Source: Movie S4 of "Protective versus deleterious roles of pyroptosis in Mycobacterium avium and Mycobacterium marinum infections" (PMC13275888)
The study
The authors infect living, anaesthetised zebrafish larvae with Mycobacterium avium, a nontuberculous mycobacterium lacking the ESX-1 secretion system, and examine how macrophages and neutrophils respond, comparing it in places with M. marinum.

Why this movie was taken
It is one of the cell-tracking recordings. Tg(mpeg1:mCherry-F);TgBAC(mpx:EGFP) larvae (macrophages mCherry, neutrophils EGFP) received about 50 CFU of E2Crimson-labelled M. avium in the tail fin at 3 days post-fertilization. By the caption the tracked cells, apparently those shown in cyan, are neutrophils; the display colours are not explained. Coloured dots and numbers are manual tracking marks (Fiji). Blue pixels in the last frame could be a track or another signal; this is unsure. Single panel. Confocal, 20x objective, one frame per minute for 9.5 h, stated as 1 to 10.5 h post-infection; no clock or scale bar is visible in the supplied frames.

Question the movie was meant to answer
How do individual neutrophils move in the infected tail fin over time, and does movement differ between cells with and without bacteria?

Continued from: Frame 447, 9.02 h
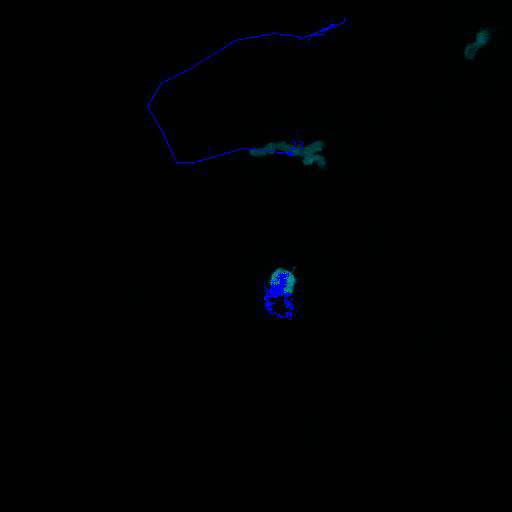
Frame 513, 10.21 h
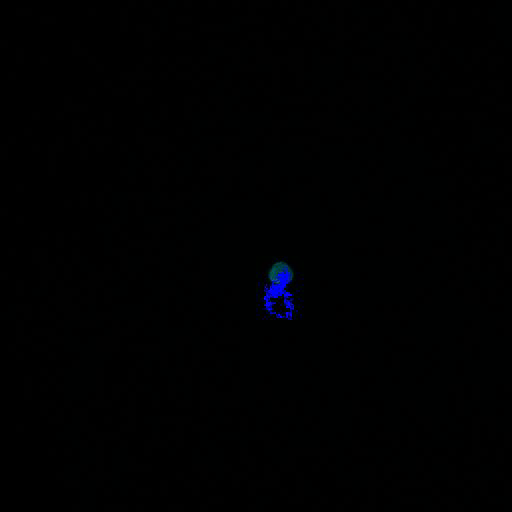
Neutrophil 8, the last of the core, probably begins to fail at the end of this interval. Until about 10.07 h it still looks alive: its EGFP is bright, and short processes appear and withdraw on different sides, the clearest at 9.62 h, while its body shifts by only part of its own width. Then, over about six minutes from 10.10 h, a bright bulb stretches away from it, briefly on a thin tether, rounds up and draws back, while the round body dims to little more than half its brightness. By 10.21 h only a dim, smooth disc without processes remains. Cytoplasm squeezed into a large bleb, followed by leakage of EGFP, would fit lytic death; no scattered pieces appear, unlike at 9. A second neutrophil that had lain hidden against 8 could instead have slipped out and changed depth. Macrophage uptake is also possible, because a tracked macrophage occupies this spot in the companion recording, but its signal shows no clear rise. A change in focus could dim 8 too, so death is unproven.

Neutrophils 14 and 23 are gone by 9.22 h; 23's earlier speed would suffice for it to leave the field. Another only touches the field's edge at about 9.3 h. None approaches, so 8's fading draws no visible swarm, perhaps because local recruitment has waned.

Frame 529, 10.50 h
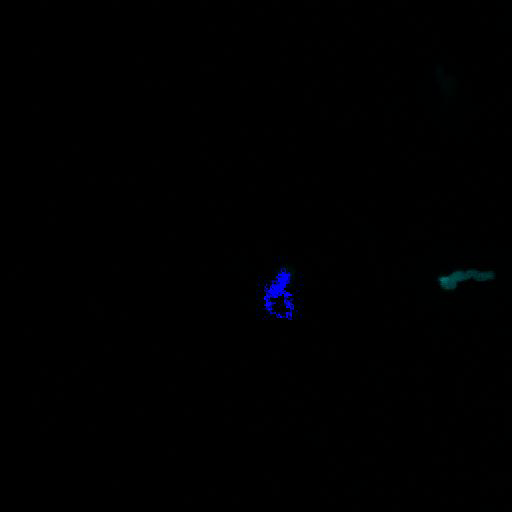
Neutrophil 8 disappears, leaving no recognizable EGFP at the core it had occupied since the start. Its round signal dims and shrinks together from 10.21 h, is a trace by 10.36 h and is gone by 10.41 h, without new processes or scattered pieces. Leakage of EGFP after lysis still fits, as would fading inside a macrophage, the fate of 7 and 10. A smooth, contracting disc is also what a round cell gives when it slips out of the focal plane, so death remains unproven.

A new neutrophil reaches the field's edge by 10.45 h and advances more than a body length within about three minutes. Its broad, probably leading end points toward 8's site and a narrow rear trails, as in polarized crawling. A signal from a dying cell could have drawn it, but earlier neutrophils entered and ignored the core, so this could be ordinary traffic. Whether this newcomer carries bacteria cannot be seen in this channel.

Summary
Neutrophils in the infected fin behave as two populations: a tethered core and mobile cells that visit it. At 1.00 h several *mpx*:EGFP cells are already packed together, presumably drawn by wound signals or bacteria. From 1.14 h, mobile neutrophils crawl, branch and reverse sharply, as expected when rival actin-rich fronts compete and myosin retracts the loser. Cells 6 and 13 leave and return repeatedly (13 until about 3.7 h), and 21 crosses the core without being held (3.1–4.0 h). Cell 14 searches beside it from about 4.9 h, leaves by 6.65 h and soon returns. A weak, short-range cue would explain these visits, as could local searching along easy paths.

Core cells keep extending processes, so they are held rather than inert, and they are lost one by one. Companion recordings of the same fin show macrophages wrapping 10 and then 7 before 1.4 h, as their EGFP fades. Only 8 and 9 are distinct by 6.65 h. Cell 9 creeps out of the core, then breaks into pieces from about 8.1 h as a macrophage touches it. Cell 8 puts out a bright bulb, dims and is gone by 10.41 h. No sustained swarm forms. The file continues for 43 more frames, in which fresh neutrophils crawl through the fin and past the old core without stopping, so recruitment to the fin had not ended.

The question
Partly answered. The movie shows clearly that movement differs between neutrophils: at 1.97 h, mobile cells 1, 6 and 13 have long, angular tracks while core tracks stay compact. It also changes within one cell, as 14's run, dense local search and second run show at 6.65 h. The comparison between cells with and without bacteria cannot be made from this movie, which displays no bacteria. In the companion recordings bacterial rods lie against 8 and far-red speckle is stronger over round core cells than over crawling ones, so bacterial load and slow movement may go together, but overlap does not prove uptake and 9 moved out with such signal over it. The pixels left at 10.50 h match 8's track at 6.65 h, so they are not evidence of bacteria. Cells leaving the field or focus, and macrophages engulfing them, cut tracks short, and no uninfected wound is shown. The clocks on two companion recordings give exactly one minute per frame, so the times used here run slightly late, by about 40 minutes at the end.

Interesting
Cell 8 stays round and within about two cell widths of its start for about eight and a half hours while probing. Bacterial rods move with its edge through the first hour, so a bacterial load or clump could hold it, as could adhesion. The behaviour is clear, the cause unknown. Imaging bacteria and an F-actin reporter together in z-stacks, with mock-injected controls, would test this.

Neutrophils 21 (3.41 h) and 14 (6.65–7.05 h) retrace their own routes. Matrix channels or trails left by the cells could guide them, or a cue could call them back. I am confident of the retracing, not the cause. Imaging collagen by second-harmonic generation and blocking Cxcr2 or LTB4 signalling would help separate these.

Macrophages help empty the core. Engulfment of 7 is convincing, because the macrophage ring closes just before EGFP falls. For 9, macrophage contact coincides with the break-up, but whether 9 was torn alive or already apoptotic is a guess, as is 14 feeding on its debris. Annexin V or caspase reporters, with membrane-labelled neutrophils and macrophage depletion, would test this.

